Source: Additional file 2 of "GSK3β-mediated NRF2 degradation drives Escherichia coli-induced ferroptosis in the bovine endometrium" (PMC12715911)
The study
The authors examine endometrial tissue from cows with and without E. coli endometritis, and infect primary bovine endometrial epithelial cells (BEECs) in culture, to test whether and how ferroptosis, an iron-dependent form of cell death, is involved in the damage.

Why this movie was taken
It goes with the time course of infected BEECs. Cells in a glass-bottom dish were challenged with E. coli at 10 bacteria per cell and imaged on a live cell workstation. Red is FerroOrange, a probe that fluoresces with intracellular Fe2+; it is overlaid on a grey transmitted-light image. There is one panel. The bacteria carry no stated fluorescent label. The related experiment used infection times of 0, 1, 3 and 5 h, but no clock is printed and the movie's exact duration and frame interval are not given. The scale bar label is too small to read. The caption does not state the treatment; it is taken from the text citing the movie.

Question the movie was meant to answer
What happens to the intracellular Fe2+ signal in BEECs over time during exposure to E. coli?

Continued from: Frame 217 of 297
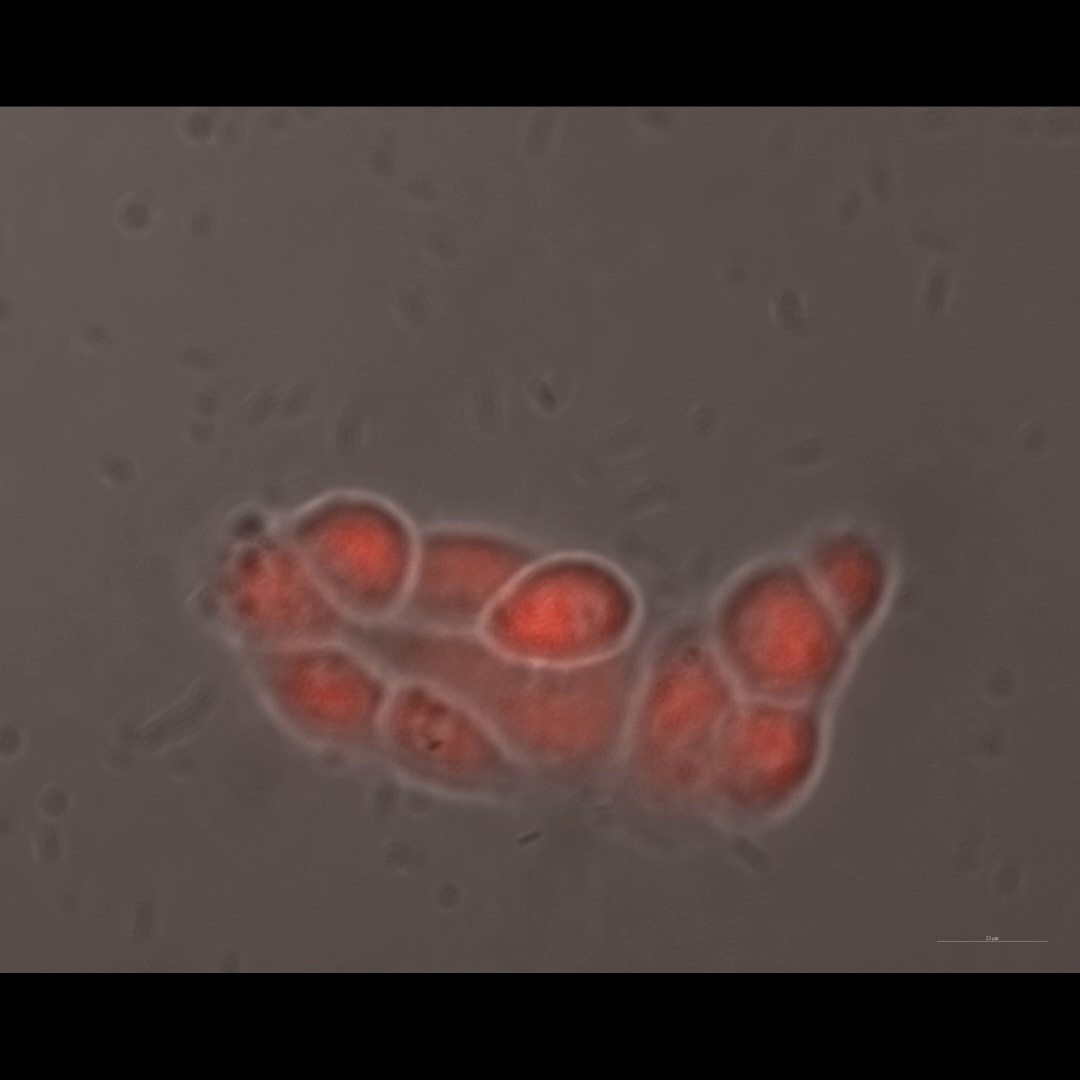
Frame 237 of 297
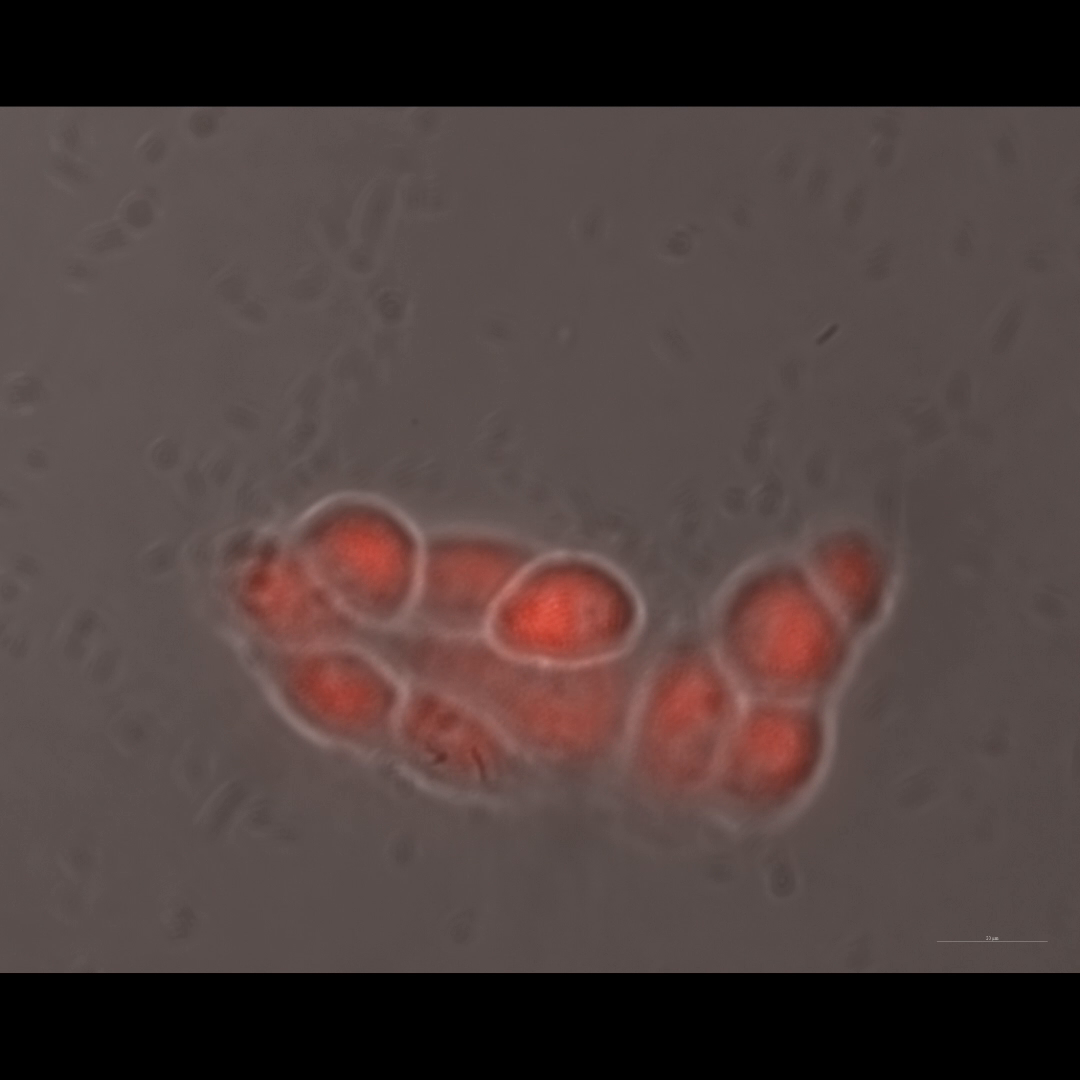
The epithelial cells are still gaining FerroOrange signal, by roughly 5 to 10% over this short interval, while bacteria multiply or collect around them. One lower cell of the larger island still holds its small, angular dark body, which shifts slightly but stays with the cell. Late in the interval a slender, slightly curved rod, matching the free rods in the medium, lies over the same cell, but it is seen in only one image. It is probably an E. coli passing over or briefly touching the cell; settling is not shown. The persistent body may be another bacterium or an internal structure, and a transmitted-light view cannot tell whether either lies on, beneath or inside the cell.

The outermost cell's surface still changes. Round dark bodies, some ringed by a bright halo, come and go over it, and dark ones return at its free tip at the end. This fits dynamic blebbing more than terminal swelling, though bacteria may contribute. The two lower cells creep inward, so contraction continues.

The rise in labile Fe2+ signal is shared by neighbouring cells, and the cell beneath the rod shows no separate local surge. No cell abruptly loses its signal, and none has visibly ruptured.

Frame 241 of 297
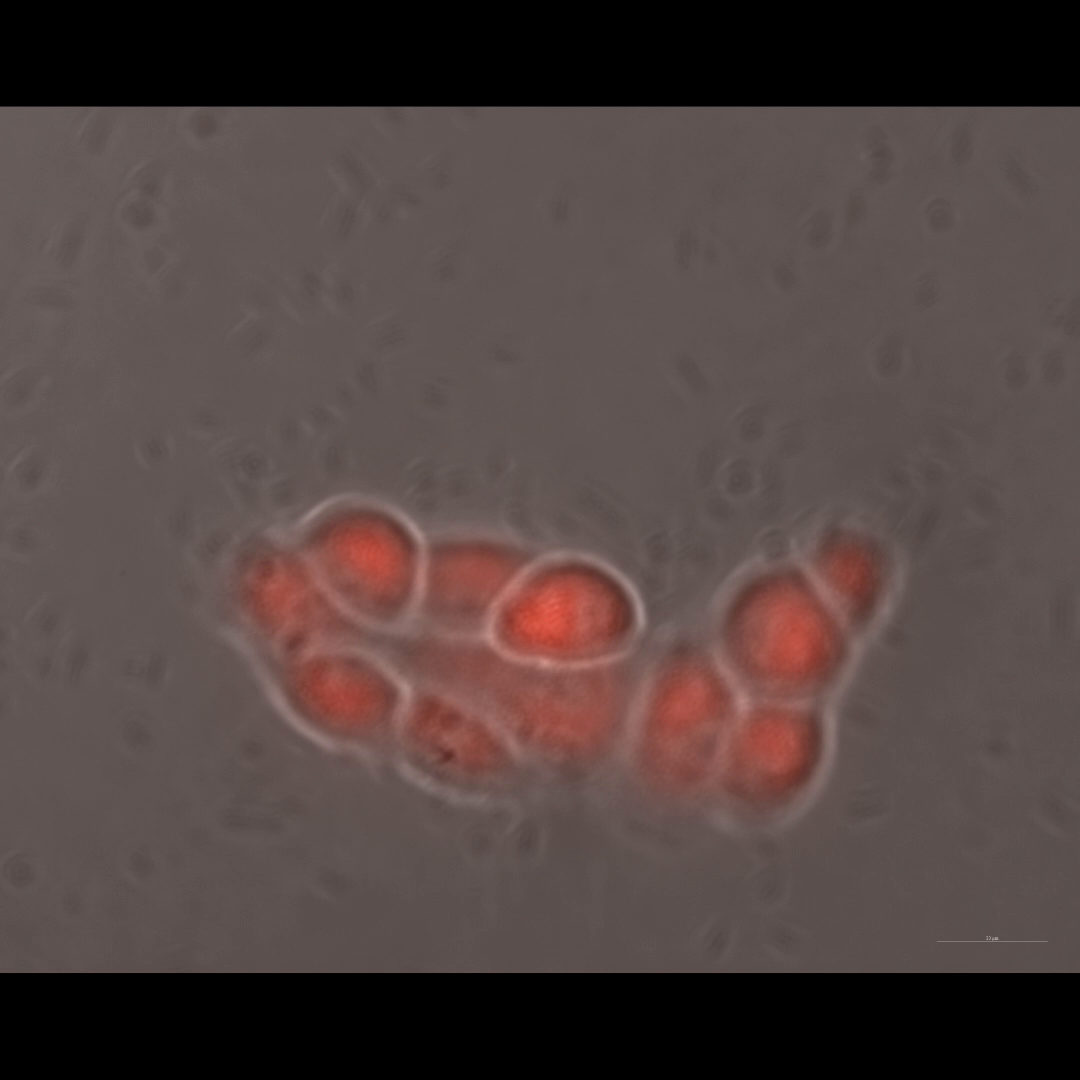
The epithelial cells hold their shape over this very short interval, which spans only one newly recorded image, and their FerroOrange signal barely changes. So short a step cannot show whether the slow rise in labile Fe2+ has stopped.

What changes is at their surfaces. On the outermost cell of the larger island, the dark bodies at the free tip are gone, and a dark body now lies near its border with the lower cell. The cell itself neither shrinks nor dims. Bacteria moving over the cell could do this, but so could blebs, which in a muscle stem cell retracted in about one minute (PMC4632591). The time between images is unknown, so the quick turnover does not tell the two apart.

In the neighbouring lower cell, the slender curved rod is no longer visible, while the darker body beside it stays put. The first was probably loosely attached or passing through focus; the second may be firmly adherent, internalised or part of the cell, which this view cannot resolve. Cell borders remain continuous and no cell has visibly ruptured.

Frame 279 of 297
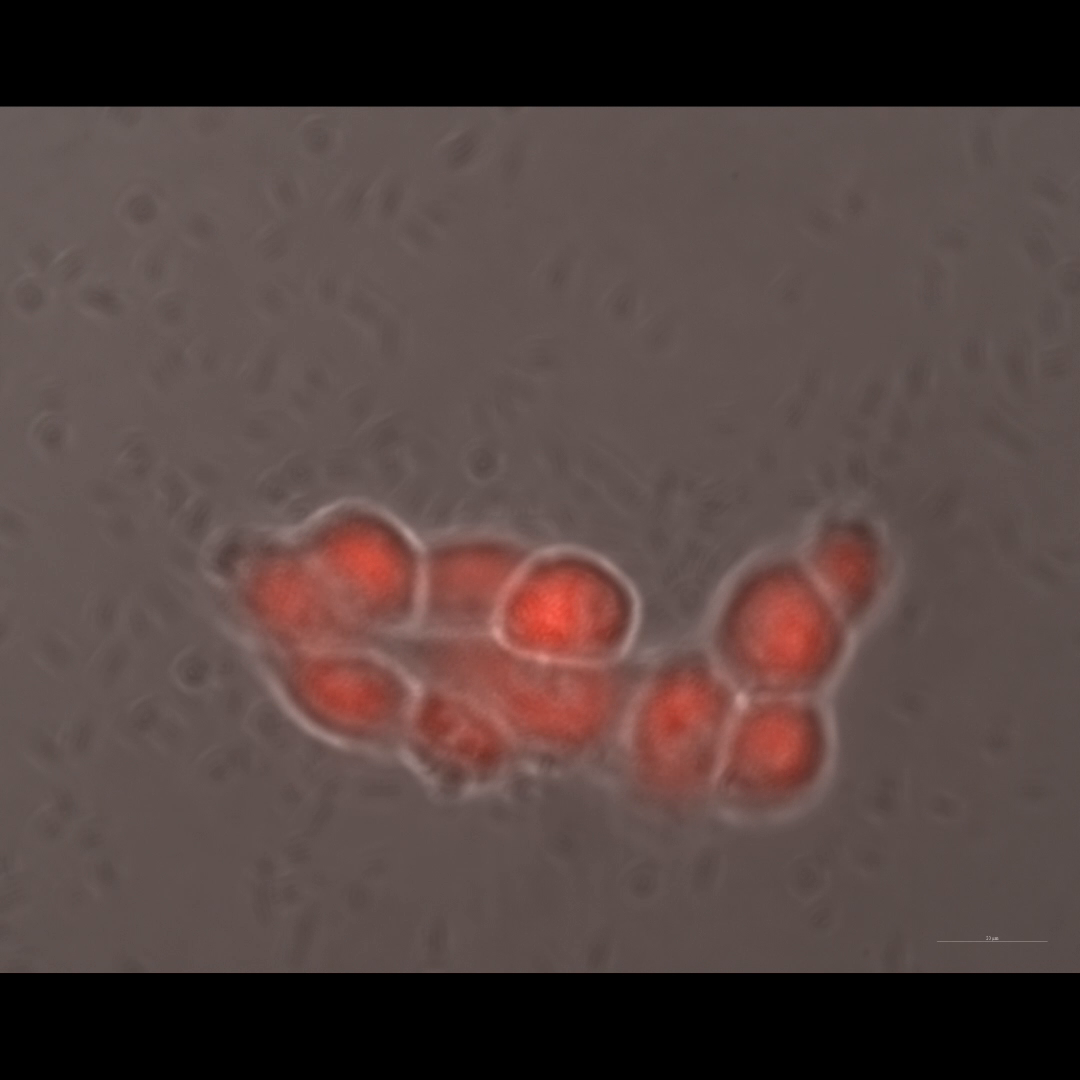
The epithelial cells' exposed margins are becoming rough where they are retracting, most clearly on the lower cell where the rod had lain. Its smooth outer edge turns irregular gradually, then dark, knobby bodies crowd it late in the interval as the cell draws slightly inward. Similar dark bodies come and go at the larger island's outermost tip, one of them a large, rounded protrusion, and on the smaller island's end cell. The large protrusion is much wider than a free rod, so blebs from a detaching cortex are likely there, and adhering E. coli may add to the smaller knobs.

The angular dark body that had stayed with the lower cell moves toward its outer margin and is then lost among the knobs, so it cannot be followed further.

The flat cell draws up its lower margin, and its FerroOrange signal rises by about a fifth, more than the roughly tenth gained by the brightest cell, which also becomes slightly more compact. The labile Fe2+ signal is therefore still climbing, helped in the flat cell by thickening. The rough-edged cells keep gaining signal, with no visible ballooning or rupture: this is surface disturbance under stress, not demonstrated ferroptotic death.

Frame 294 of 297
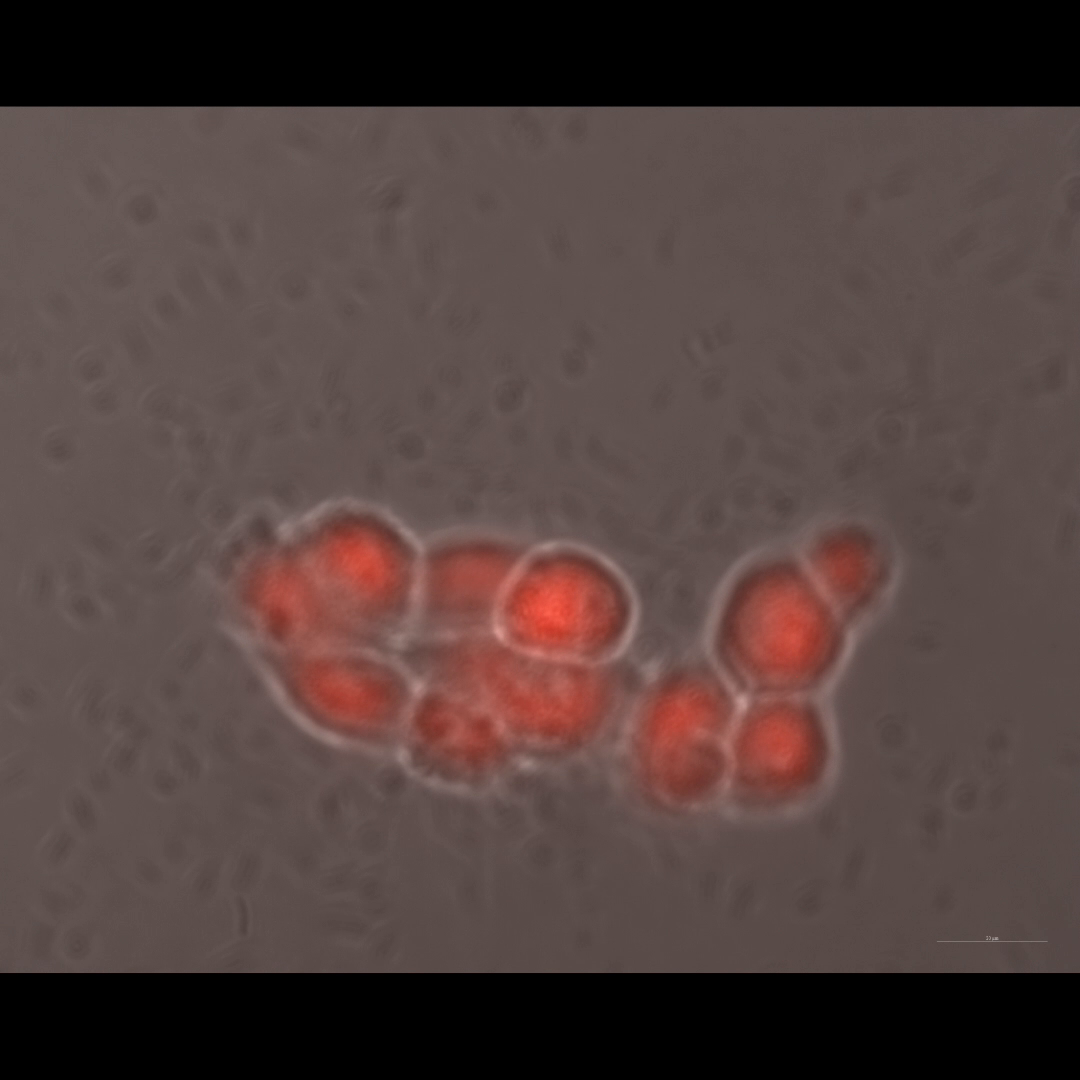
The epithelial cells are still contracting, and the two islands begin to pull apart. Where the flat cell faces the smaller island, the pale contact line has broadened into a gap in which FerroOrange signal falls while the cells on either side brighten. The islands' late contact was therefore weak, whereas borders between cells within each island mostly persist.

The lower cell of the larger island quickly loses its most protruding knobs, leaving a bumpy rim, and the smaller island's end cell becomes smoother again. The roughening was therefore partly transient, which fits retracting blebs or loosely attached E. coli better than lasting surface damage.

The smaller island's cell facing the larger one also changes. A dark body appears at its outer margin, then dark spots lie over the cell, and finally a large, rounded outline encloses a dimmer patch. This could be a bleb seen from above or a vacuole; it is far larger than a single rod, and uptake is not shown.

FerroOrange still rises slightly, by about 5 to 10%, most in the flat cell. No cell visibly ruptures or loses its signal, so the movie supports rising labile iron under stress, but does not itself show ferroptotic death.

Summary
Endometrial epithelial cells form a uterine barrier by gripping their substrate and each other, and they keep reactive Fe2+ low by storing most iron in ferritin. At frame 1 they are spread in two islands, with modest, perinuclear FerroOrange signal and few probable E. coli nearby. By frame 106 the free lamellae have withdrawn, the cells have domed and the signal has risen in every cell. Contraction then slows, but the signal does not level off: it keeps climbing to frame 294, when the brightest cell is over four times and the flat binucleate cell about nine times its starting level. The outermost cell of the larger island becomes knobby from about frame 98 and probably blebs from then on; other margins roughen later. Probable bacteria stay sparse until about frame 175, then rise about fourfold in the open medium. Late on, the two islands pull apart, while borders within each mostly persist. No cell visibly ruptures or suddenly loses its signal. The movie holds about 62 distinct images, each repeated for several frames, and without a clock they cannot be converted to hours.

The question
The intracellular FerroOrange signal rises throughout exposure to E. coli, in every cell. It climbs fastest before about frame 66, but only about a third to a half of the gain in most cells is reached by frame 106, and the rest comes steadily afterwards, with no plateau. The movie answers the question partly. Summed over both islands, with background subtracted, the signal rises about 2.5-fold while the islands shrink. Simple stacking of the same probe into taller cells should not raise that sum much if the imaging is widefield, so this favours an expanding labile Fe2+ pool. However, probe uptake and product accumulation could also raise it, and the background brightens too, so signal is not a direct measure of Fe2+ concentration. The rise also begins while visible bacteria are still few. No uninfected control is shown, so the movie alone cannot attribute the rise to bacteria. It shows neither lipid peroxidation nor death, so it does not demonstrate ferroptosis.

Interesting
1. The islands contract while their internal junctions mostly hold, though the contact between the islands opens late (frames 1 to 294). Infection may weaken matrix adhesion or raise actomyosin tension before it breaks junctions. I am confident of the contraction, unsure of its cause. Traction-force imaging, paxillin and E-cadherin labels, and uninfected or heat-killed-bacteria controls would test this.

2. The flat binucleate cell starts dimmest and gains proportionally most as it narrows (frames 1, 106 and 294). It may handle iron differently, or simply be thin at first and thicken later. The difference is clear; thickness seems the likelier explanation. Confocal volumes with an inert cytoplasmic dye, plus ferritin staining and an iron chelator, would separate them.

3. Round dark bodies turn over on the outermost cell in nearly every image, beginning before bacteria become numerous (frames 98 to 294), with no visible local Fe2+ surge. Blebbing is the likelier reading, with bacteria contributing later; the curved rod at frame 237 is probably a bacterium, but it is seen in one image only. A membrane dye, fluorescent E. coli, faster imaging and a ROCK inhibitor would test this.

